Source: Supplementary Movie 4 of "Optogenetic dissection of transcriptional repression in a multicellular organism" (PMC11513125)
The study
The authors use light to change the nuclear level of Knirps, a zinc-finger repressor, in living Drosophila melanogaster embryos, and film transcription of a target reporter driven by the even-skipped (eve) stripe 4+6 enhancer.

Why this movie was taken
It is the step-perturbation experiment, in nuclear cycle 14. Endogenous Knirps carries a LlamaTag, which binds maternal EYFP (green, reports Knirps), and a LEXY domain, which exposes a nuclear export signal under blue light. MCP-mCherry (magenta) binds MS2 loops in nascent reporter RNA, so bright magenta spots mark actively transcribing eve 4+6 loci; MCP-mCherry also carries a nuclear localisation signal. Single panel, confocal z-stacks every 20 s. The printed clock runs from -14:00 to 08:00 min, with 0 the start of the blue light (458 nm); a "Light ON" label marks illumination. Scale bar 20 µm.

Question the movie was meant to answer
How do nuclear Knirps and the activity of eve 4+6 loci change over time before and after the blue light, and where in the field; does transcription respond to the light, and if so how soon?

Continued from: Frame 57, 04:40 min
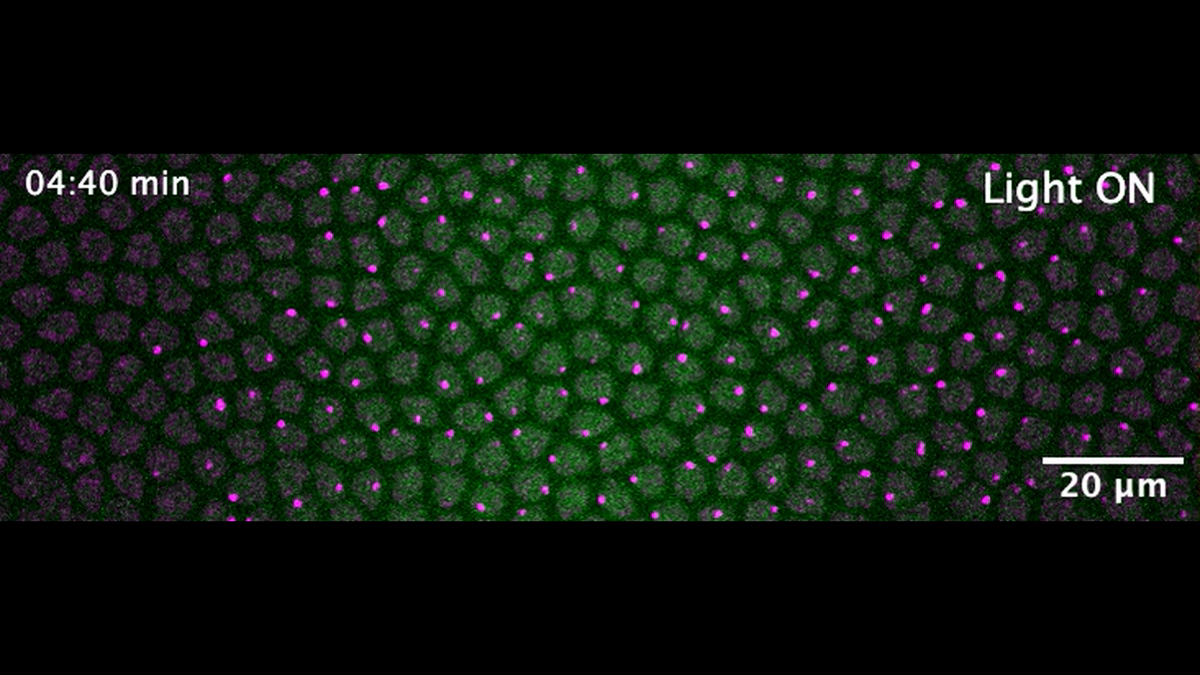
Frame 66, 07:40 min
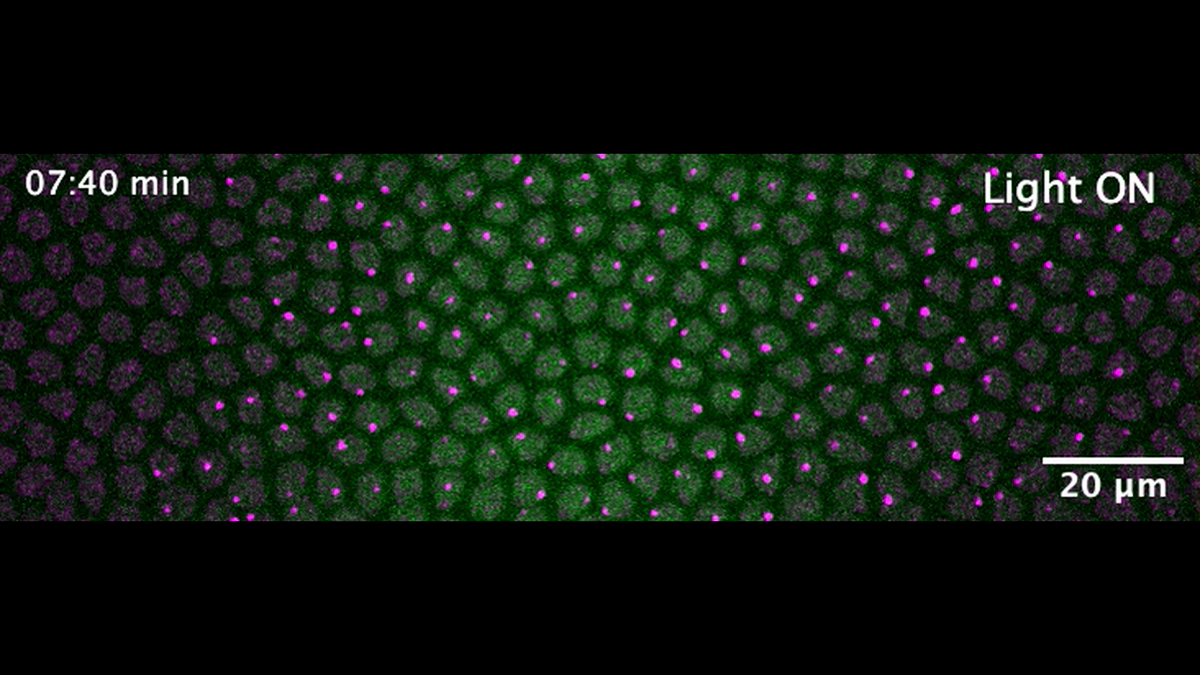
The eve 4+6 loci have settled into a new active state, and the former Knirps band keeps transcribing without a gap between the two domains. Nuclear EYFP in the centre stays only weakly enriched. Its ratio to the cytoplasm creeps from about 1.45 to 1.55, mostly because the cytoplasm dims, while the nuclear level rises only about 3%. Continued light is probably holding export and re-import close to balance, with at most a slow return of Knirps. The central loci have not gone silent again.

Most loci keep an MCP-mCherry spot throughout, but their output varies: in the centre as many loci brighten as dim, and on the scale-bar side some dim over one to two minutes while neighbours hold steady or strengthen. This fits bursting around a maintained level.

Activity thins at the outermost scale-bar edge, where little Knirps was present. The authors' unilluminated embryo thins there too at a similar stage, so neither light nor Knirps export is needed for it. A border input, perhaps Hunchback, could explain this. The silent opposite flank keeps its boundary. Reactivation has therefore filled the region Knirps repressed rather than turning on every nucleus.

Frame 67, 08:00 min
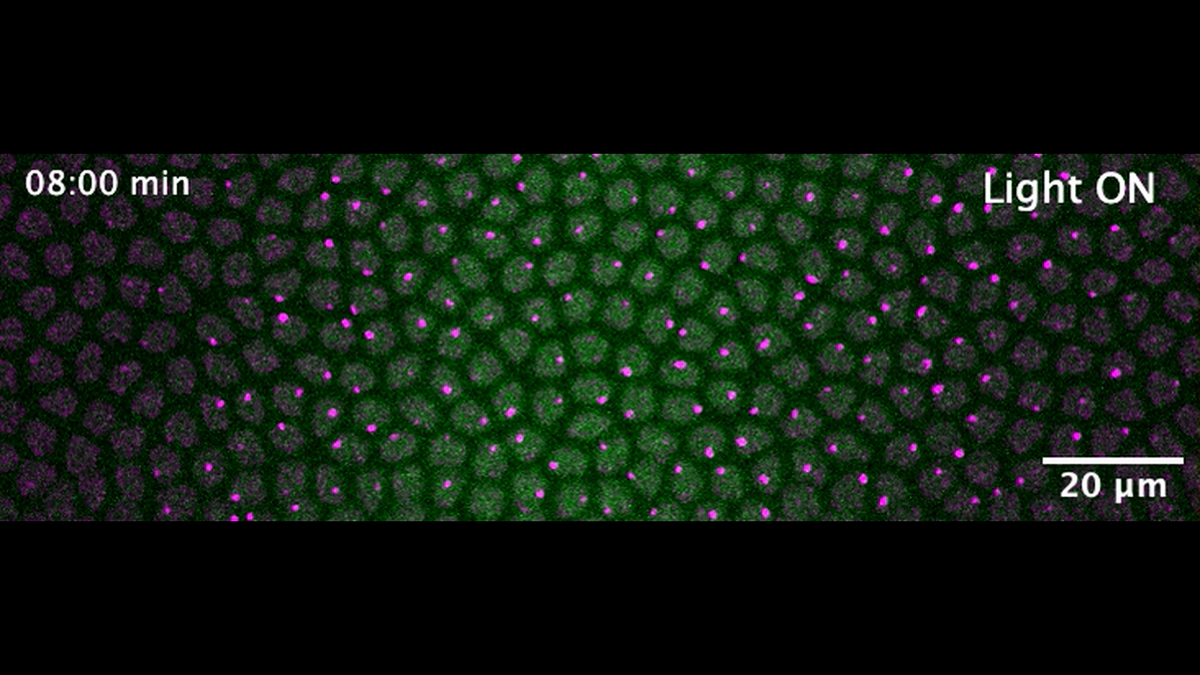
The system holds its derepressed state over these last 20 seconds. Most eve 4+6 loci across the former Knirps band keep their MCP-mCherry spots, with few large brightness changes, and nuclear EYFP stays weakly enriched with no sharp return of Knirps.

In the mostly silent flank, one nucleus near the boundary gains a small spot at its edge. It could be a brief, leaky initiation, but one frame cannot separate that from noise, and its neighbours stay dark. Knirps export therefore still has not activated this region, which probably lacks activators or is held off by another repressor.

Over the whole step, a large share of nuclear Knirps left within one imaging interval, central loci began restarting after about 80 s, and most had restarted by about three minutes. Repression thus appears to need continued high nuclear Knirps. Because the light stays on to the end, this movie cannot show whether returning Knirps would silence these loci again.

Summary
Knirps silences the eve 4+6 enhancer in an abdominal band, leaving active domains on either side. At -14:00, nuclear Knirps, reported by captured EYFP, was only slightly enriched, and two thirds of the loci fired across the future silent zone. Activity rose to nearly nine in ten at about -11:00 while Knirps accumulated in the dark, then weakened from about -08:30. Clear spots remained in about three fifths of central nuclei at -05:20, one quarter at -03:00 and fewer than one in ten at -00:40. Loci switched off individually, each spot usually fading over one to two minutes, probably as polymerases ran off.

At 00:00, blue light cut the nuclear-to-cytoplasmic EYFP ratio from about 2.1 to 1.4 within one 20 s interval, probably through LEXY-driven export, and it fell no further. Transcription followed later: small spots appeared in formerly dark central nuclei from about 01:20, half had a clear spot by 02:40 and about 70% by 03:40, and the gap between the domains had closed by 04:40. Activity held until 08:00 while Knirps stayed low in nuclei, with a slow upward creep. The flank opposite the scale bar stayed mostly silent, so Knirps export restores transcription only where the enhancer is otherwise able to fire.

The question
The movie answers clearly that transcription changes after the light. Nuclear Knirps rises from -14:00 until just before the light, strongest in the central band, roughly doubling, and the eve 4+6 loci there go dark (mainly -05:20 to -00:40). Knirps drops at 00:00. A few loci on the scale-bar shoulder come on within 20–60 s, though bursting may contribute; the first clear response in the centre comes about 80 s after light onset. Half the restarts fall between about 110 and 200 s, with no reliable order across the band. The far flank barely changes.

The causal answer is strong but partial. In the authors' unilluminated embryo the band goes dark at a similar nuclear EYFP level and stays dark for more than ten minutes while Knirps keeps rising, so the return of spots is not normal development. A LEXY-free illuminated control is still needed to exclude a direct light effect, although the band-restricted response argues against it.

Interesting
1. Loci in similarly Knirps-rich nuclei silence minutes apart (half of the central switch-offs span about 3 min), and one inside the band still fires at light onset. Repression may be a probabilistic switch that Knirps makes more likely. Confidence is moderate, because bursting complicates timing. Test: track each locus with its nuclear EYFP, and compare two tagged alleles in one nucleus.

2. Loci restart within minutes although the light leaves residual Knirps in the nuclei. Nuclear EYFP then matches that at about -08:00, when about 70% of central loci fired, and a similar share fires after recovery. This suggests little lasting memory of silencing. Confidence is moderate: blue light adds some signal of its own, EYFP not bound to Knirps affects the reading, and longer repression was not tested. Test: calibrate Knirps, vary the repressed period and light dose, then return to darkness and ask whether silencing resumes at the same level.

3. The flank opposite the scale bar keeps its silent boundary after export, and the outer scale-bar edge thins as it does in the unlit embryo. Another repressor, perhaps Hunchback, which demarcates stripes 4 and 6 [PMC4006794], or missing activators could set these limits. The boundary is clear; its cause is a guess. Test: repeat the export with Hunchback reduced or its enhancer sites mutated.

